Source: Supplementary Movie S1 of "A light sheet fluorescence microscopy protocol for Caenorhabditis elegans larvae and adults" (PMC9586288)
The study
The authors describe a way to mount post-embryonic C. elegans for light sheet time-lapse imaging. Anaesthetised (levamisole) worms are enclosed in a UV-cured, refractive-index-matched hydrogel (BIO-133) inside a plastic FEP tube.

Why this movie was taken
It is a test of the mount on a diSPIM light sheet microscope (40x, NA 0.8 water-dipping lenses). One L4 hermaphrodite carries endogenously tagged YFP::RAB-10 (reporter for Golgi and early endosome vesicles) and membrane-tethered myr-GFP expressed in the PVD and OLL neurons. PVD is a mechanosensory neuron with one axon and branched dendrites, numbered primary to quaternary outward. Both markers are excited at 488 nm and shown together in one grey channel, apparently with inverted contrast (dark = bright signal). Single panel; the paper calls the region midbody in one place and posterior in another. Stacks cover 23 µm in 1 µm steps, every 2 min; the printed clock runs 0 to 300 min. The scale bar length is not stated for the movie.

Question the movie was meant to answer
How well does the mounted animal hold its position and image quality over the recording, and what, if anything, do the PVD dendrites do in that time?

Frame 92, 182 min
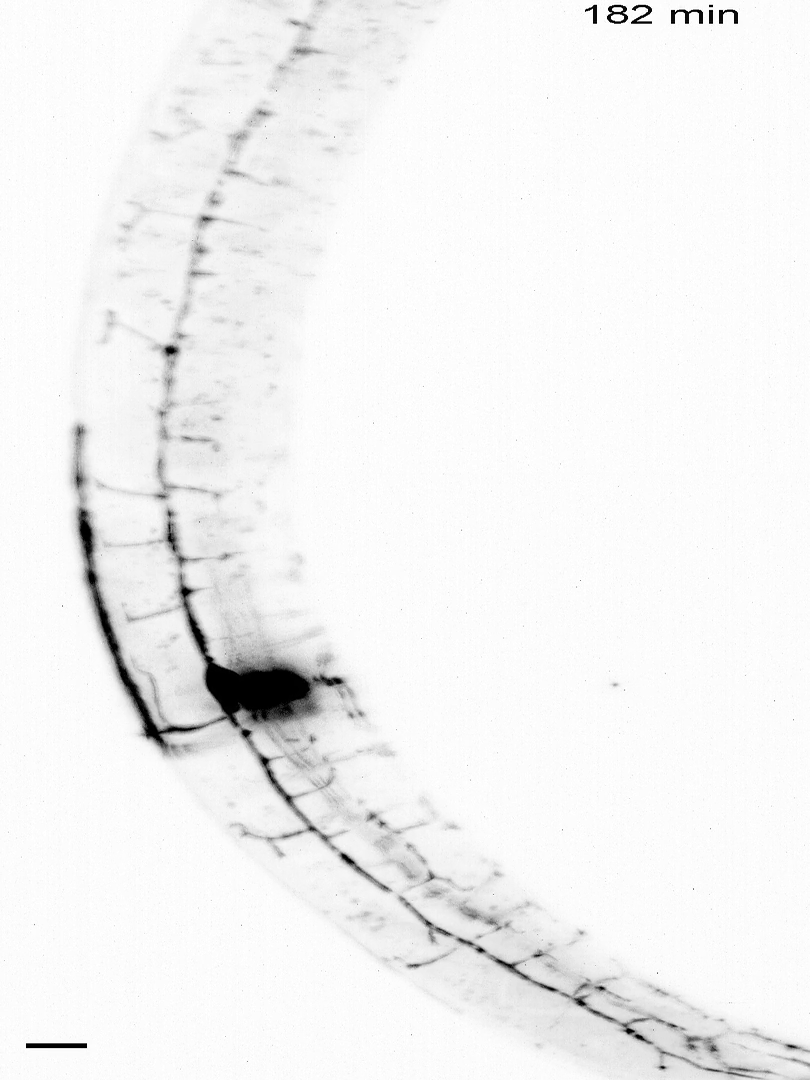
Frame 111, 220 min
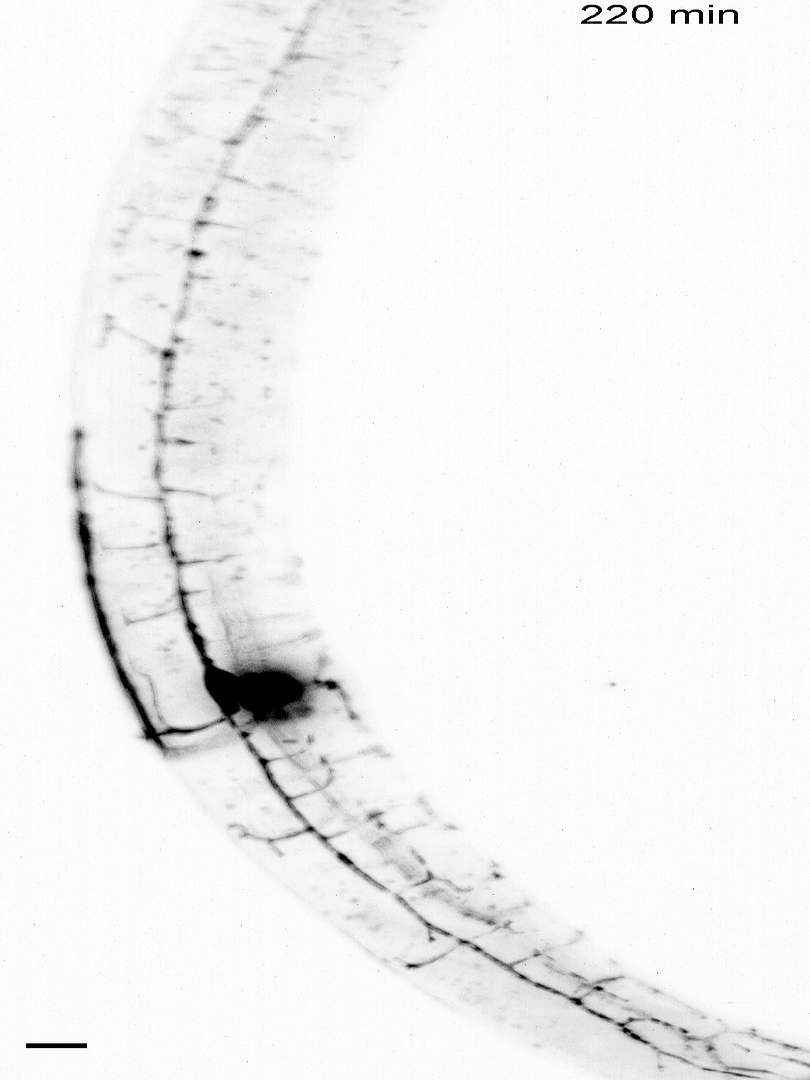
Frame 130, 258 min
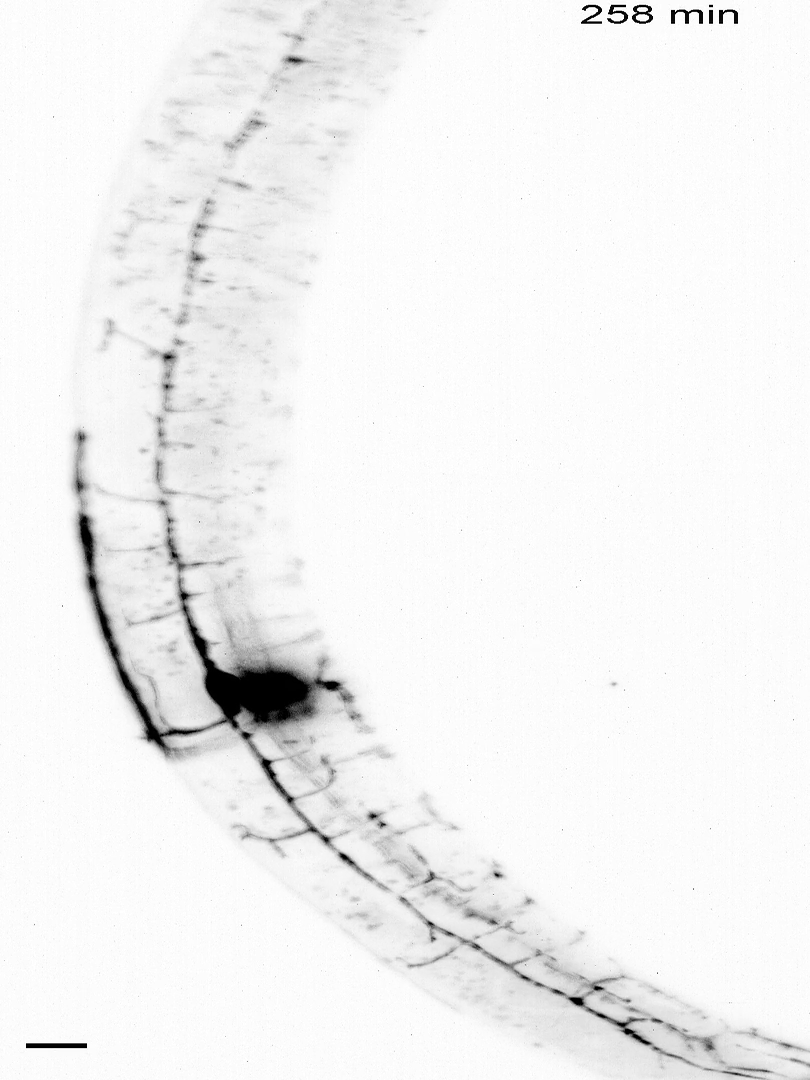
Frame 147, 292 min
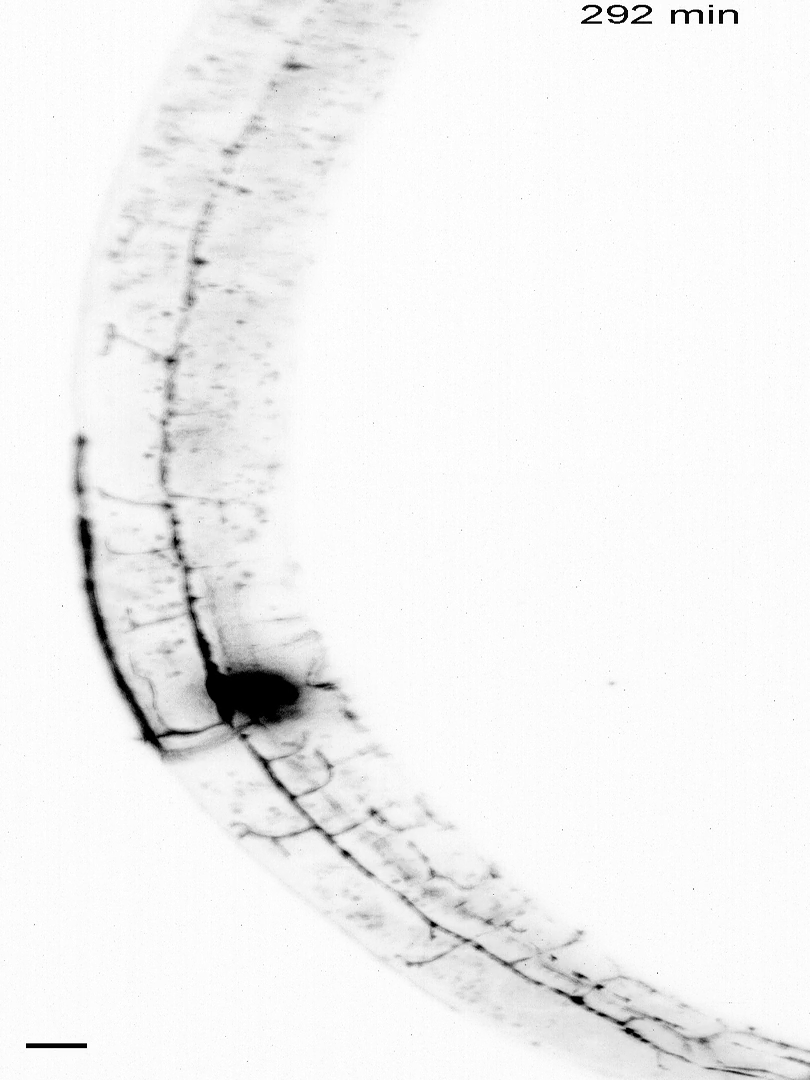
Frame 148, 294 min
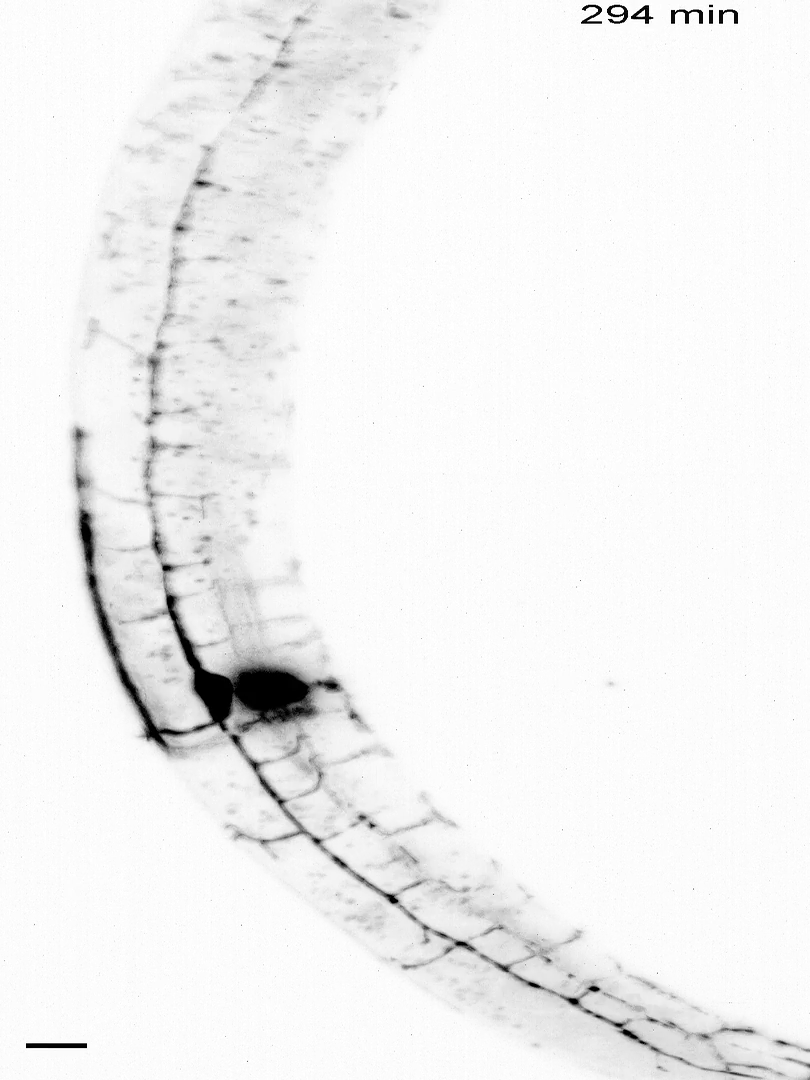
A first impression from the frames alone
Puncta multiply across the body wall during the long rest, anterior first. Seen: the body wall carries few puncta early. From about 150 to 180 min they multiply well ahead of the soma, and by about 258 min they are also obvious ventral to the soma. The rise happens mostly while the pose is steady, so rolling cannot produce it, and bleaching would reduce signal. Established: RAB-10 marks Golgi and endosomal carriers in many tissues, whereas myr-GFP is restricted to neurons. Inference: epidermal RAB-10 compartments may be enlarging or accumulating through immobilisation or light stress, or through pre-moult secretion. Autofluorescent granules or a slow depth change remain possible. The head-to-tail order is the unexplained part.

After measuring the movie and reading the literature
Fluorescent dots accumulate in a mounted worm's flank
In one anaesthetised worm filmed for five hours in a light sheet mount, small bright dots roughly doubled along much of the flank ahead of a nerve cell body and rose in fewer places behind it, without a head-to-tail order in timing, and the movie cannot show what the dots are.

What cannot be tested comes first. This is one worm in one movie, projected to a single grey channel that mixes YFP::RAB-10 with neuronal GFP. No untagged, GFP-only or unilluminated worm is available, so the identity and cause of the dots are open. The claimed head-to-tail order in time was tested and failed.

The increase itself is real in this worm. After repairing the dendrite trace, spots ahead of the PVD soma rose from 125 around 110-125 min to 236 near 280 min. Counting only compact spots, which removes pieces of branches, they rose from 58 to 147. Ventral spots behind the soma rose from 31 to 54. The detector found no rise outside the worm, blank background was constant and no frames repeated. Many dots seem to brighten in place, by eye in kymographs.

It is not the whole body wall. Of 24 local bins, 16 rise and 2 fall; with compact spots 15 rise. Ahead of the soma 12 of 14 rise, behind it 4 of 10. The dorsal region behind the soma falls or stays flat, though branches and glare make it hard to judge. At the strictest threshold the anterior count fell before rising, from 94 to 75 to 117. Compact spots were already rising before frame 76.

Timing does not run from head to tail: neither half-rise nor onset relates to position (p 0.64 to 0.74). The first reader's impression has a basis, because the gain is larger ahead of the soma (7.9 against 1.2 spots per bin). The anterior image is also the more smeared one, which keeps an optical cause alive.

Movement explains little. In the steady window the dendrite kept its relative position and the body narrowed 2-3%. The 294 min twitch did not remove the dots, nor did early twitches reveal them. Raw stacks would be needed to exclude slow depth change.

Skin endosomes carrying YFP::RAB-10 are the leading guess, because that tag is on the endogenous gene while GFP is neuronal. Autofluorescent granules are a serious rival, and neuronal vesicles in skin a weaker one. Fasting and UV-A curing are acknowledged limitations of the mount; light, levamisole and pre-moult secretion are also possible triggers.

The source discusses dendrite growth only, yet its Figure 2C insets show the extra dots. I found no paper reporting the time course in limited open searches. The practical message is a caution: in this recording the signal was not stationary over five hours.

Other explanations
1. Autofluorescent lysosome-related granules rising with light or fasting, about 25%. FOR: 488 nm every 2 min; L4 gut granules respond to blue light (PMC12610399); the ventral floor also rises a little (A far 6.2 to 9.2). AGAINST: that response is a seconds-long flash in intestine; some dots lie near the body edge. Untested: untagged worm.
2. Slow depth or focus change, about 15%. FOR: the anterior image is smeared; whole-movie narrowing about 7% (244 to 227 px), axial compression; the rise is greatest where the image is most smeared. AGAINST: most narrowing precedes the main rise; dendrite position steady; twitches neither reveal nor remove the dots. Untested: raw stacks.
3. PVD membrane shed and taken up by skin, about 10%. FOR: far-anterior dendrite contrast 51 to 46; neuronal exophers break into scattered hypodermal vesicles (PMC10023159). AGAINST: those are adult touch-neuron exophers; none noticed here; many dots lie far from branches. Untested: myr-GFP alone.
4. Beading or fragmenting of PVD branches counted as dots, about 5%. AGAINST: compact-only count still rises 58 to 147 and isolated dots are visible between branches.
5. Display scaling, noise or duplicate frames, under 3%.
Fasting and UV-A curing are triggers, not separate dot identities; the source lists both as limitations.

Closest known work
Nearest: PMC9586288 (source, opened): same worm; dots visible in Fig. 2C but not described or counted. New here is only the count over time, its patchiness, the larger gain ahead of the soma, and the lack of ordered timing.
PMC4578882 (opened, keyword passages): RAB-10 and exocyst in PVD with the same wyIs592 marker; no epidermal time course in passages read.
PMC4669152 (opened, keyword search): RAB-10 in PVD; no epidermal or time-lapse match.
PMC10023159 (opened, passages): scattered neuron-derived vesicles in hypodermis over hours; adult touch neurons, preceded by exophers.
PMC12610399 (opened, passages): blue-light changes of L4 gut granules; seconds, intestine.
PMC10166553 (opened, passages): epidermal trafficking and molting, NEKL mutants; no RAB-10 match.
PMC7339059 (opened, passages): stress reporters under immobilisation; no endosome counts.
PMC12407279 (search result only): autofluorescence rise as a phototoxicity assay.

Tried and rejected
Head-to-tail timing: rejected by half-rise and by onset. An anterior bias in amount was kept.
Start at frame 76: rejected; compact spots already rise before.
'Whole body wall': rejected; 16 of 24 bins rise, and dorsal behind the soma does not clearly rise.
Dendrite tracing failure as the source of the counts: tested; only 1.8% of far-posterior positions and none elsewhere needed repair, and the rise stands.
Image-correlation persistence: invalid, background gave 0.96-0.84.
Axon tip as a depth marker: not used, it may be the true axon end.
Median haze as independent evidence: not used, it mixes dots with diffuse signal; the 20th-percentile floor rises modestly.
Late far-posterior dendrite intensity and dendrite intensity at the twitch: not used, ridge tracing failed there.

